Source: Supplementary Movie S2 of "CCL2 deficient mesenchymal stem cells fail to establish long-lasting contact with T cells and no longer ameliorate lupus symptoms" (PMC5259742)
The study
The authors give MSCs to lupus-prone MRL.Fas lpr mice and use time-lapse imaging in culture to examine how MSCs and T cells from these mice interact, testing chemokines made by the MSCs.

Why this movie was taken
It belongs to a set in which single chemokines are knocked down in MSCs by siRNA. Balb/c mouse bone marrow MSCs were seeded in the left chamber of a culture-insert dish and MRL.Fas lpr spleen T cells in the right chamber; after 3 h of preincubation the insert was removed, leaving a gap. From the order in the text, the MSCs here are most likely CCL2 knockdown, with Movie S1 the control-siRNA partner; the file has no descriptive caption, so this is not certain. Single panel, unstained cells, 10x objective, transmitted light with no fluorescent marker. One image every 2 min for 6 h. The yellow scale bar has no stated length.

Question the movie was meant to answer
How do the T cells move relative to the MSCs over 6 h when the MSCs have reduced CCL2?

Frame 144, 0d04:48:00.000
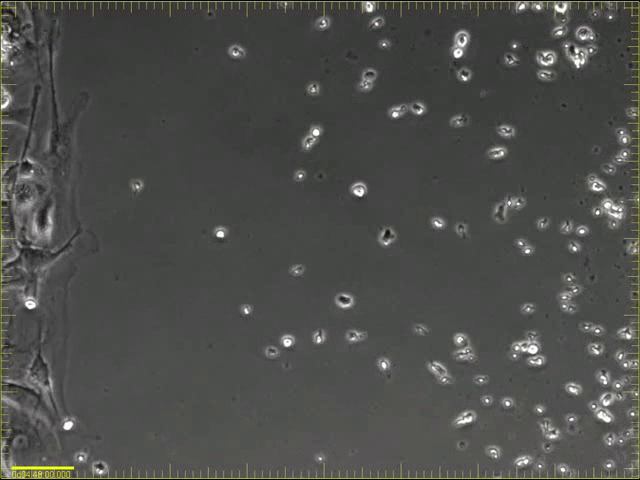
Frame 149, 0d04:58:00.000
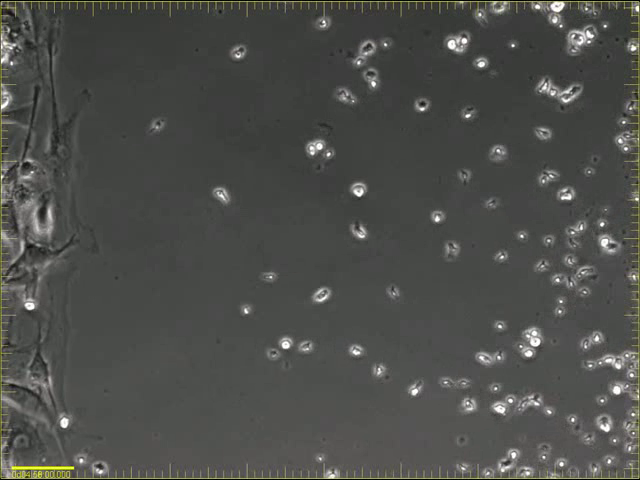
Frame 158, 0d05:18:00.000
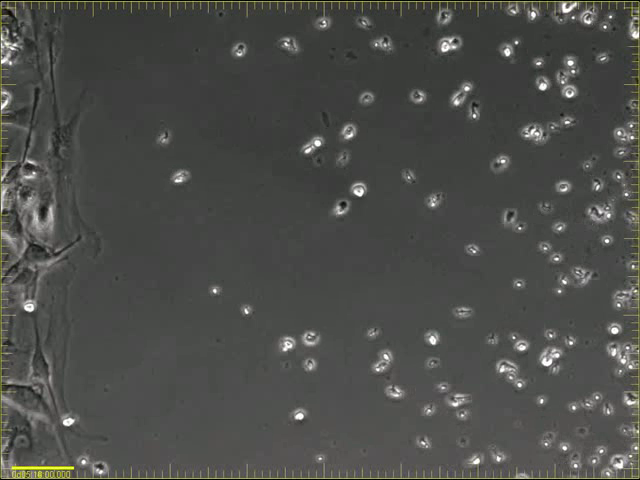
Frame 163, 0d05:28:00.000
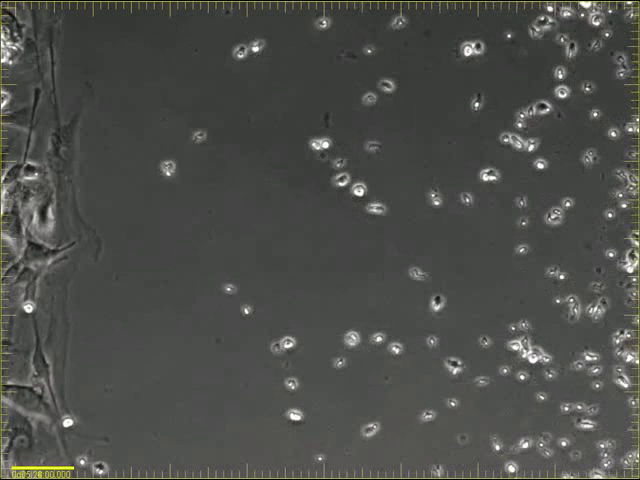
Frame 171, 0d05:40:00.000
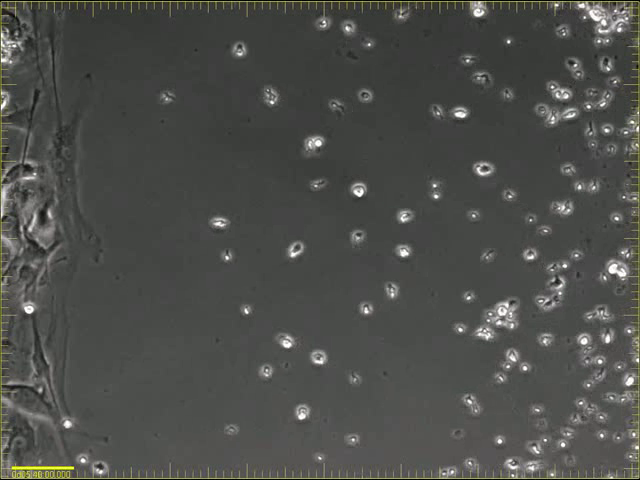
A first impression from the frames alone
A T cell that hauled a bright body for hours stops in open gap and becomes a new contact site. Seen: after long excursions with the body trailing through turns, the bright cell or pair settles in one place at about 4 h 50 to 5 h and stays near there to the end, while other T cells come, touch and leave. It then resembles the older stationary bright cells that neighbours visit. Inference: carrier or cargo may have died, become firmly adherent, or formed a stable synapse-like contact. If so, some stationary nodes in the gap are made during the assay by carriers that arrest. Identity through crowded contacts is not certain.

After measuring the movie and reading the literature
Dragged round cell stalls twice in open gap
One bright round cell that T cells had dragged for nearly two hours slowed when another T cell left the group, moved once more, then stayed put for the last 70 minutes while its attached T cell kept wriggling; nearby cells were no more common there than at random sites.

What cannot be tested comes first: the cells are unlabelled, so death, mode of attachment and carrier identity are inference. All counts concern one round body in one movie.

The stop is real. The body is dragged at about 6 px/min for nearly two hours, then in the last 70 min stays within a 3.7 px RMS radius. Drift is about 0.1 px. Fifty-one frames are near-repeats, so many steps are 4 min.

The first reader's timing was incomplete. The body first stalled at frames 112-134. It moved again, 55 px net at 134-146, then stalled to the end. One of two stalls therefore reversed, which argues against reading a stall as death or permanent commitment.

At the first stall a motile cell leaves and a small phase-bright cell stays. The companion's darkest contrast moves from -32 to +10. I tested whether one cell could do this: none of 42 free tracks shows so large a lasting shift, and one comes near. Against me, two of eight dark free cells lost their dark contrast for long runs, and an earlier phase-bright companion hauled the body at 5.1 px/min. A carrier change is thus likely (0.6), not shown, and it does not explain the second stall. Adhesion of the body to the dish or a tethered carrier might.

The attached cell pivots and changes outline until frame 181, so carrier death is unlikely. The body may be dead, but nothing here shows it.

The 'new contact site' is not supported. Cells touch it, yet neighbour area around it is 137 px against a random-site median of 162. This ring measure could miss brief touches. Three of three other fixed gap objects checked were already fixed in the opening hour, so nothing supports carriers making such nodes in general.

Of four other movies opened, none repeats the full sequence. S3 has one body that shifts and then rests, without a steady carrier. S4 is a weak negative, because the same search finds the known main-movie body only in fragments and S4 is dimmer. S1 and S6 could not be tested.

The paper shows this field in Fig 4a but reports only migration; its contact data concern MSCs, and Fig S3 is the human version. The closest opened work describes 'dancing' T cells anchored by the uropod on astrocytes (PMC8100528). What is left is one possible hand-over of a dragged body. Labelled carriers, a viability dye and faster frames would decide it.

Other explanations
For the first stall: same carrier rounded up and the leaver was a visitor, 0.3; for: dark contrast fades in 2 of 8 dark free cells, overlap at 112; against: size of the lasting shift (0 of 42), leaver mostly dark. For the second stall: stronger adhesion of the body or a tethered carrier, 0.4; for: 3.7 px radius while the companion pivots; against: no direct test, and the first stall reversed. Carrier death, 0.03; against: shape change to frame 181. Stable synapse or signalling stop, 0.05; no marker; against: movement resumed once. New attracting contact site, 0.05; against: neighbour area below the random median; the ring measure does not count individual touches, so brief true contacts may be missed. Drift, focus or repeated frames, under 0.02; fixed objects and moving neighbours exclude it.

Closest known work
Nearest opened: PMC8100528 (passages): 'dancing' human CD8 T cells, uropod fixed at a focal point on an astrocyte, body oscillating round it, able to detach and re-attach. Same: pivoting about an anchor. Differs: anchor is an astrocyte, not a movable bright body; no hauling. PMC3995717 (passages): transient homotypic contacts of motile CLL B cells; no cargo in passages read. PMC5259742 (passages): T cells slow on MSCs; different partner. Not opened, abstracts only: PMC2965768 (uropod contacts in HIV-infected T cells) and PMC2928276 (TCR stop signal). Left as new: only hauling with a stop and possible carrier change, in one example. Four searches found no paper on cells passing a body between them; coverage is limited.

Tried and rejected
Bright-spot trackers jumped to the companion or lost the body; the disc filter still marks the companion at frames 62 and 66, so the pre-58 track is discarded and speeds were recomputed without those frames. First leaver track caught a fixed cell at (369,76), redone from 116. Rejected: drift, frozen frames, carrier death, excess visits. Nodes made by stalled carriers: 3 of 3 other fixed gap objects checked were already fixed in frames 2-37, so 0 of 3 supports the general claim. S6 disc search gave non-specific hits.

